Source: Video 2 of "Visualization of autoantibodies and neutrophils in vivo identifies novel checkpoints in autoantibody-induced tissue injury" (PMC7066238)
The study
The authors inject rabbit IgG against type VII collagen (COL7) into mice to induce the blistering disease epidermolysis bullosa acquisita, and use multiphoton microscopy of the ear skin of anaesthetised mice to follow the antibody, its target at the dermal-epidermal junction (DEJ) and myeloid cells.

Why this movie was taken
It is one of four movies (2-5) cited together for myeloid cell behaviour in the skin of LysM-eGFP mice. eGFP (green) marks neutrophils and monocytes; settings favour the brighter neutrophils. Blue is probably the second harmonic signal of collagen, but no colour key is given. The caption does not say whether this mouse received anti-COL7 or normal rabbit IgG, whether the ear was mechanically irritated, or the day after injection. Single panel, field about 250 × 250 µm; stacks were 90 µm deep. Scale bar 40 µm. The printed clock runs from 0 to 14 min over 29 frames, so about 30 s apart; the colour bar labelled Time is a time scale.

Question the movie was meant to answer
How do eGFP+ cells behave in the ear skin over minutes: do they move, and how long do they stay in one place?

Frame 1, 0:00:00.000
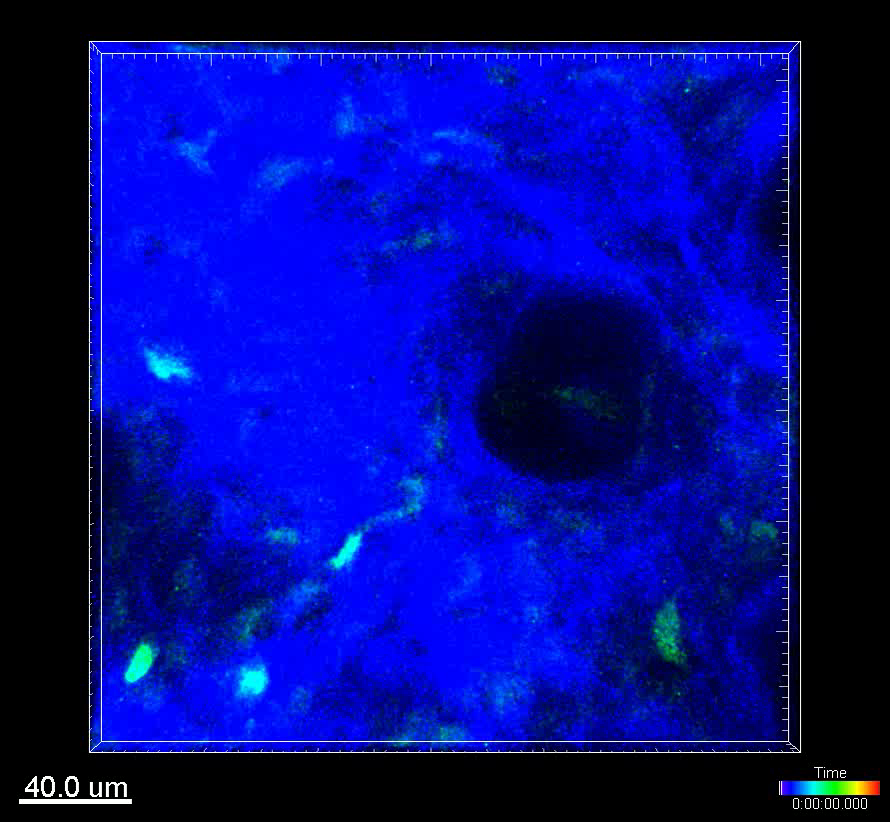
This is the dermis of a living mouse ear, a collagen scaffold threaded with small vessels and hair follicles and patrolled by myeloid cells. The dense signal, probably collagen second harmonic, fills most of the field. It is missing from a round gap about 60 µm wide, probably a hair follicle with its sebaceous gland, since epithelium contains no fibrillar collagen.

LysM drives eGFP strongly in neutrophils and more weakly in monocytes and macrophages. Neutrophils normally circulate and enter skin in numbers only when called. In this disease model, IgG bound to COL7 at the DEJ can recruit them through complement and Fc receptors, and they then release the proteases and oxidants that split the skin. The film asks whether such cells crawl or stay put; this mouse's treatment is not stated.

At the start, eGFP-bright cells are few, about five, and scattered rather than gathered around the follicle, so there is no dense infiltrate here. Most are compact or elongated, 10 to 20 µm long, and are probably neutrophils. One slender cell lies in line with a fainter strand leading toward the follicle, perhaps inside a capillary or squeezed between fibres. Dimmer, irregular cells may be monocytes or macrophages, or cells lying deeper. Elongation hints at crawling, but one frame cannot show movement.

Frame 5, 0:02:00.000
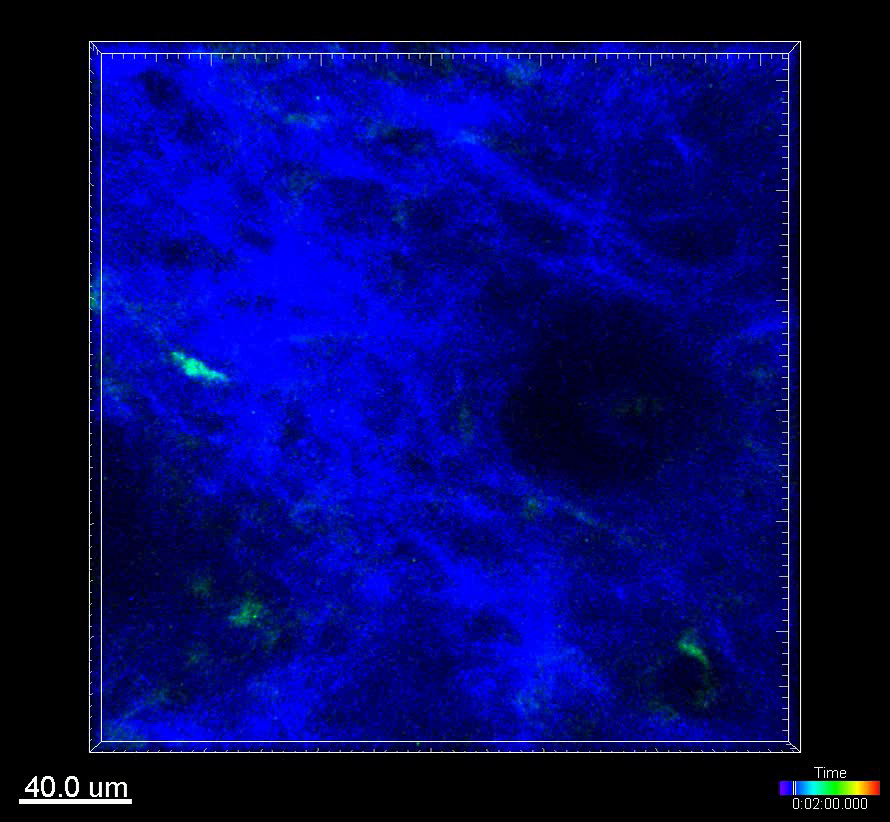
At least one eGFP+ cell is crawling. The brightest cell, in the lower-left dermis, advances at every time point toward the follicle. After allowing for roughly 10 µm of shared tissue drift, it covers about 35 µm in 2 min, or 18 µm/min. That pace fits actin-driven neutrophil migration in other tissues and is far slower than blood flow. It ends dimmer and more diffuse, perhaps because it is changing depth in the tissue as it goes.

Not all cells travel. The elongated cell at the left margin shifts only with the tissue, yet it rounds up and then stretches to about 20 µm, so it is active while staying put. Another cell, beside a small round collagen-free gap about 15 µm wide, becomes a thin arc along its edge, perhaps hugging a vessel or a small hair follicle seen end-on.

The slender cell and its strand vanish within 30 s, and the compact cell nearby fades. Because the follicle outline and collagen texture change too, a shift in depth is likelier than departure in blood.

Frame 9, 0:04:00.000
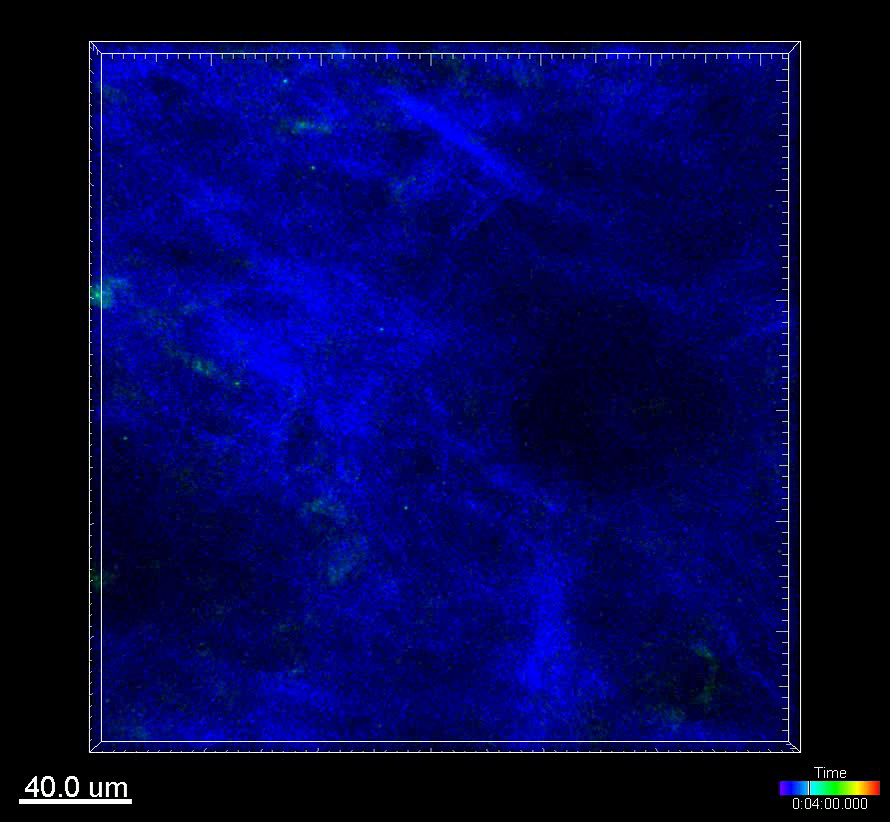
The crawling neutrophil from the lower-left dermis is still migrating. It moves on past nearly stationary neighbours, roughly toward the follicle, covering about 35 to 40 µm in 2 min, or nearly 20 µm/min. Its pace is uneven, with a step of about 16 µm in 30 s, almost nothing in the next, then 6 and 15 µm, as expected if a leukocyte pauses and re-polarises among collagen bundles. It fades as it goes but can still be followed. One track cannot show whether a chemoattractant guides it.

The elongated cell near the left margin holds its place within a few micrometres. Its body shortens from about 20 to 10 µm and dims, leaving a faint strand that runs along the rim of a small round gap back toward a second cell at the very edge. I would not read this as death or departure. The strand could be a cell process or several thin cells lining the gap. The collagen also dims and changes texture, while the edge cell brightens, so a shift in depth explains this better than bleaching. The arc-shaped cell has stayed beside its collagen-free gap, consistent with a perivascular or perifollicular position.

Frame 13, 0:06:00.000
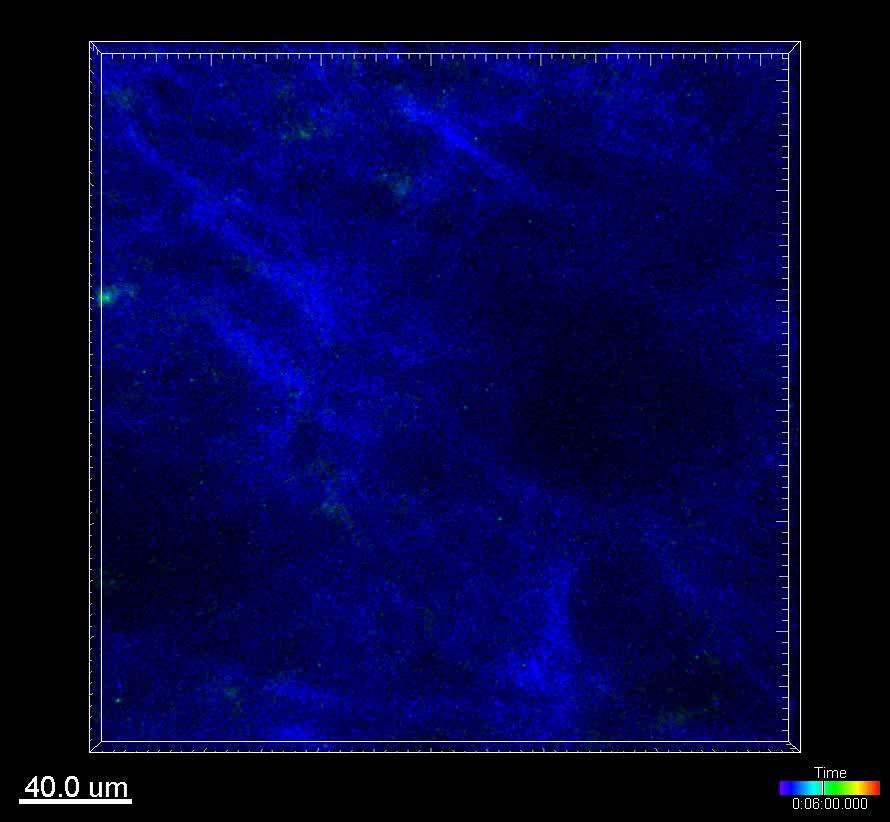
Most eGFP+ cells now stay in place, and the crawling neutrophil is slowing or slipping out of view. What is probably the same cell advances about 13 µm in the first minute, with a shorter second step, still roughly toward the follicle. It then becomes too faint to separate from its stationary neighbour, so its arrest or exit cannot be judged.

That neighbour shifts by only a few micrometres. The two cells in the upper dermis also hold their positions, though one shortens and dims. The bright cell at the left margin stays put and keeps a short inward extension throughout, which changes curvature and thins, perhaps a leukocyte holding a protrusion in the matrix without moving its body. Such sessile cells could be paused neutrophils or resident macrophages, which eGFP alone cannot distinguish.

The arc-shaped cell thins to a line tracing the rim of its gap until about 5:00, then breaks into faint specks. The collagen haze meanwhile resolves into separate bundles, and a new collagen-free gap opens below the follicle, so a continuing depth shift probably explains much of the fading. Still, no new swarm gathers.

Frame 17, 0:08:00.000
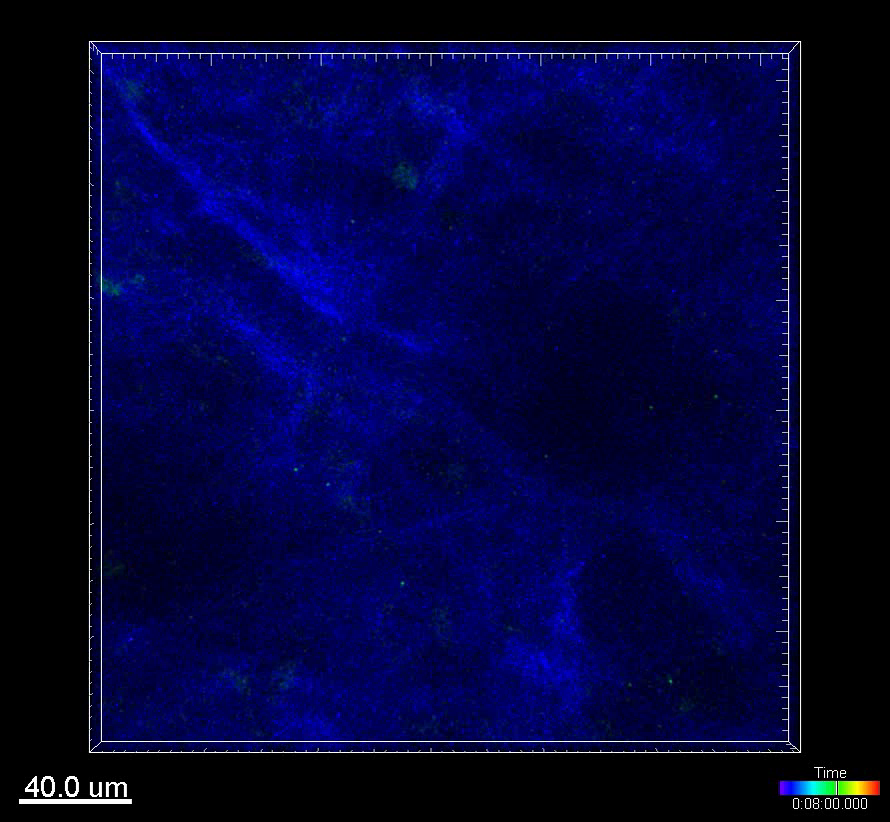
The visible eGFP+ cells now all stay put, so over these two minutes the myeloid cells are sessile rather than patrolling. The left-margin cell, the stationary neighbour of the former crawler and the rounder cell in the upper dermis shift together by about 4 µm, essentially the shared tissue drift. The upper-dermis cell pulls in its ragged flank and stays compact, which could be a retracting protrusion. The left-margin cell's inward extension weakens to a trace at 7:00. By 7:30 it shows as a spot separate from the dimming body, either a protrusion rebuilt or a thin link falling below detection.

No continuous track of the crawling neutrophil remains. A faint patch appears between its last position and the follicle, about 30 µm on, then barely moves; whether this is the crawler, now paused, or another cell entering the imaged depth is unclear.

One collagen bundle sharpens while another fades, so slow depth drift probably continues and explains the second upper-dermis cell fading. There is still no clustering at the follicle.

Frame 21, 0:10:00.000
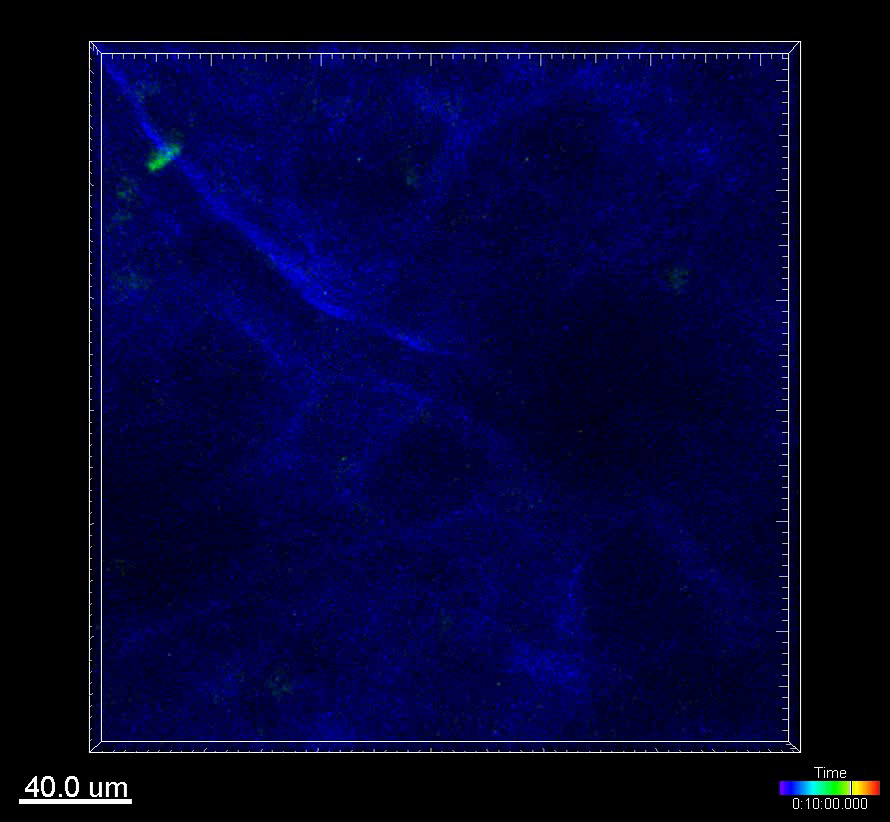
Fast and slow myeloid cells have joined the sessile ones. By 9:30 a very bright eGFP+ cell, most likely a neutrophil, has appeared just inside the left margin, with no bright precursor 30 s before. By 10:00 a bright but dimmer cell lies across a thick collagen bundle about 25 µm away. If they are the same cell, it averaged about 50 µm/min, fast for crawling; in another film of this series elongated eGFP+ cells can be followed step by step at up to about 40 µm/min. It also changed from a wedge to a short bar, as a deforming, motile leukocyte would. Carriage along a small vessel with a brief stop, or two separate cells, would fit too. Its faint neighbours brighten only slightly, so a depth shift alone does not explain this arrival.

On the follicle's far side a faint eGFP+ cell brightens and creeps about 13 µm away from the follicle in 2 min, more than the tissue moves, so it is probably crawling slowly.

The left-margin cell's body fades while the part reached by its former extension becomes the brighter. It may have drawn itself inward by several micrometres, or depth drift may have swapped which part is in view. The rounder upper-dermis cell fades in place. The uncertain patch near the follicle is lost as a collagen-rimmed gap sharpens there. Two movers are not a swarm.

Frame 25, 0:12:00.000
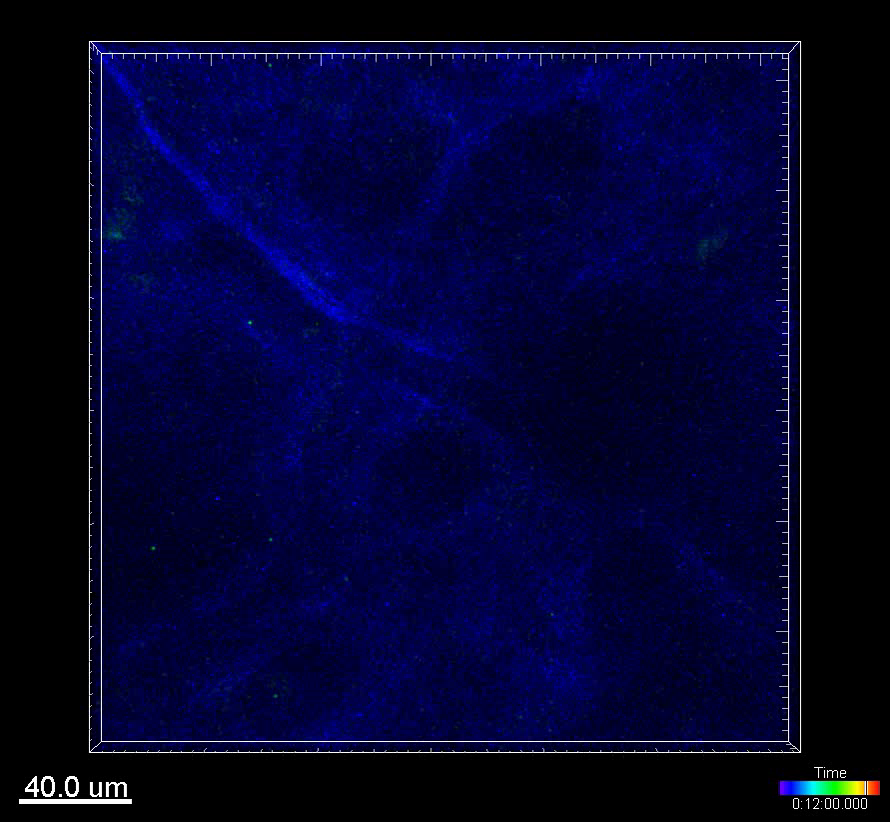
The bright myeloid cell at the thick collagen bundle leaves within 30 s: it is gone by 10:30, while the bundle stays sharp and the faint cells nearby stay visible. A depth shift of the tissue therefore explains its loss poorly. A leukocyte that paused in a small vessel and was then carried away would fit. So would one crawling rapidly out of the imaged depth, as it was already dimmer at 10:00. No vessel is labelled, so I leave both open.

The cell on the follicle's far side keeps crawling. It brightens sharply, elongates along its path and advances about 15 µm in 2 min after allowing for tissue drift, at a modest 7 to 9 µm/min, then begins to dim. Body and heading line up as they do in a polarised leukocyte. It is still moving away from the follicle, but one heading cannot show whether anything attracts or guides it.

The left-margin cells barely move, though one spot at the edge brightens by 11:30, near where the bright visitor first appeared; this could be another cell edging into view. Other eGFP+ cells fade with the lower dermal collagen, probably through depth drift. No cluster forms.

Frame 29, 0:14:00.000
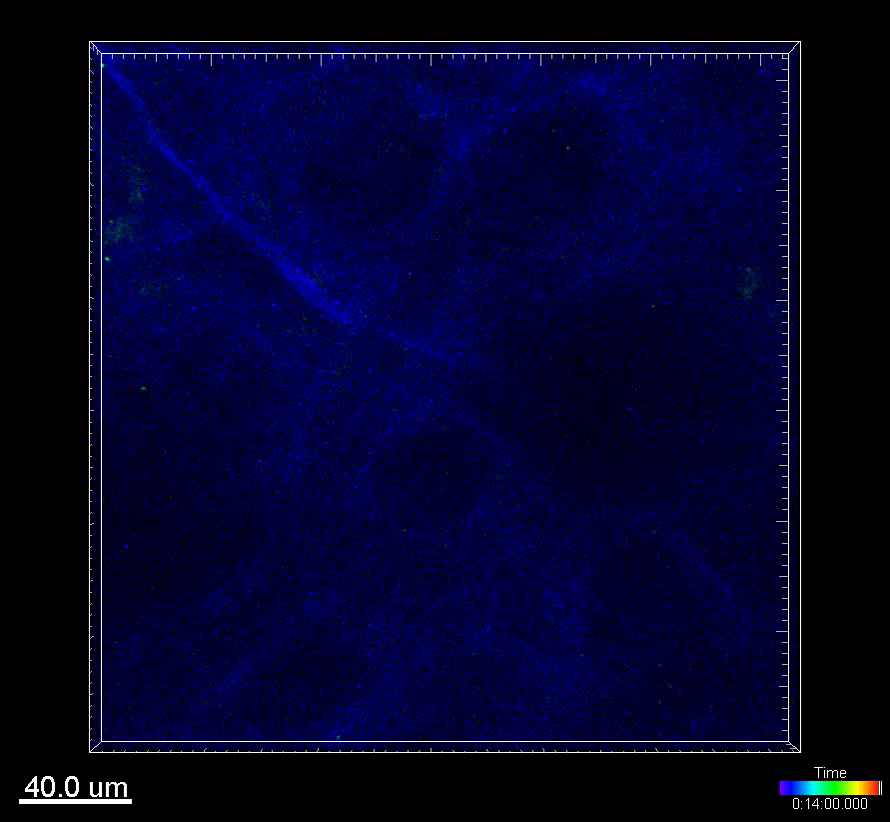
The eGFP+ cell on the follicle's far side is still crawling, which strengthens the reading that it is a migrating leukocyte. It advances only about 4 µm in the first 30 s, while drawn out along its earlier heading, then takes steps of about 6 to 9 µm and turns. After allowing for drift its path is about 26 µm in 2 min, or 13 µm/min, faster than before, and its net displacement is about 20 µm because of the turn. It ends elongated along its new direction. The turn suggests that it re-polarised, perhaps steered by collagen or a vessel. It now skirts the follicle rather than heading straight away.

The left-margin cells shift only with the tissue. Their changing brightness gives no clear sign of crawling.

Over 14 min, two eGFP+ cells clearly crawl, others stay for minutes and one bright visitor was in view for at most a minute and a half, with no swarm forming. Without the treatment or a control, this behaviour cannot be attributed to anti-COL7, and depth drift makes many residence times minimum estimates.

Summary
Skin myeloid cells move between the blood and the collagen-rich dermis, where they crawl by actin-driven shape change, pause or settle. In LysM-eGFP mice the brightest are probably neutrophils, and dimmer ones may be monocytes or macrophages. At 0:00 about five bright cells lay scattered around a probable hair follicle. From 0:00 to 4:00 one crawled unevenly toward the follicle at nearly 20 µm/min, then slowed and could not be followed beyond about 5:00. From 4:00 to 8:00 the other visible cells mostly kept their places, although some changed shape. A very bright cell was present at 9:30 and 10:00 and gone by 10:30. From about 8:00 to 14:00 another cell crawled, first away from the follicle at 7 to 9 µm/min, then faster, at about 13 µm/min after 12:00, as it turned to skirt it. No swarm formed. The collagen dimmed and changed texture throughout, probably partly through depth drift, so many cells that faded need not have left.

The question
Partly. Some eGFP+ cells move and others stay. The 0:00 to 4:00 interval shows the first crawler, and 8:00 to 14:00 the slower one. Cells near the left margin shifted mainly with the tissue, as seen at 4:00 and 8:00, and the rounder upper-dermis cell kept its place from about 4:00 to 9:30, so some remained for at least five minutes. The bright cell of 9:30 to 10:00 was in view for at most a minute and a half, and may be one cell or two. True residence times remain unmeasured because depth drift cuts tracks short and only a few cells are visible. The movie cannot say whether anti-COL7, irritation or normal surveillance set this behaviour, since treatment is not stated and no control is shown.

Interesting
The brief visitor (9:30 to 10:00) could be a neutrophil that paused in a small vessel and was swept on, or one crossing the tissue rapidly. At about 50 µm/min, if one cell, it is only a little faster than elongated eGFP+ cells followed continuously at up to about 40 µm/min in another film of this series, so crawling is plausible and my confidence in the vascular reading is low. An intravascular dye with imaging every second or so, covering a deeper stack, would separate these.

One cell formed a thin arc along a round collagen-free gap about 15 µm wide from about 2:00 to 5:00, then broke into specks. It could be a perivascular macrophage, a leukocyte hugging a vessel wall, or a cell lining a small hair follicle. The arc is clear, but what fills the gap is a guess. Labelled endothelium plus Ly6G and CD206 antibodies would test it.

The left-margin cell kept its place while a short inward extension persisted from about 4:00 to 6:30, weakened at 7:00 and showed as a separate spot by 7:30; by 10:00 that part outshone the fading body. This could be probing followed by a short pull inward. Confidence is low, because depth drift could mimic it. A membrane reporter, drift-corrected stacks and local actin inhibition would help.

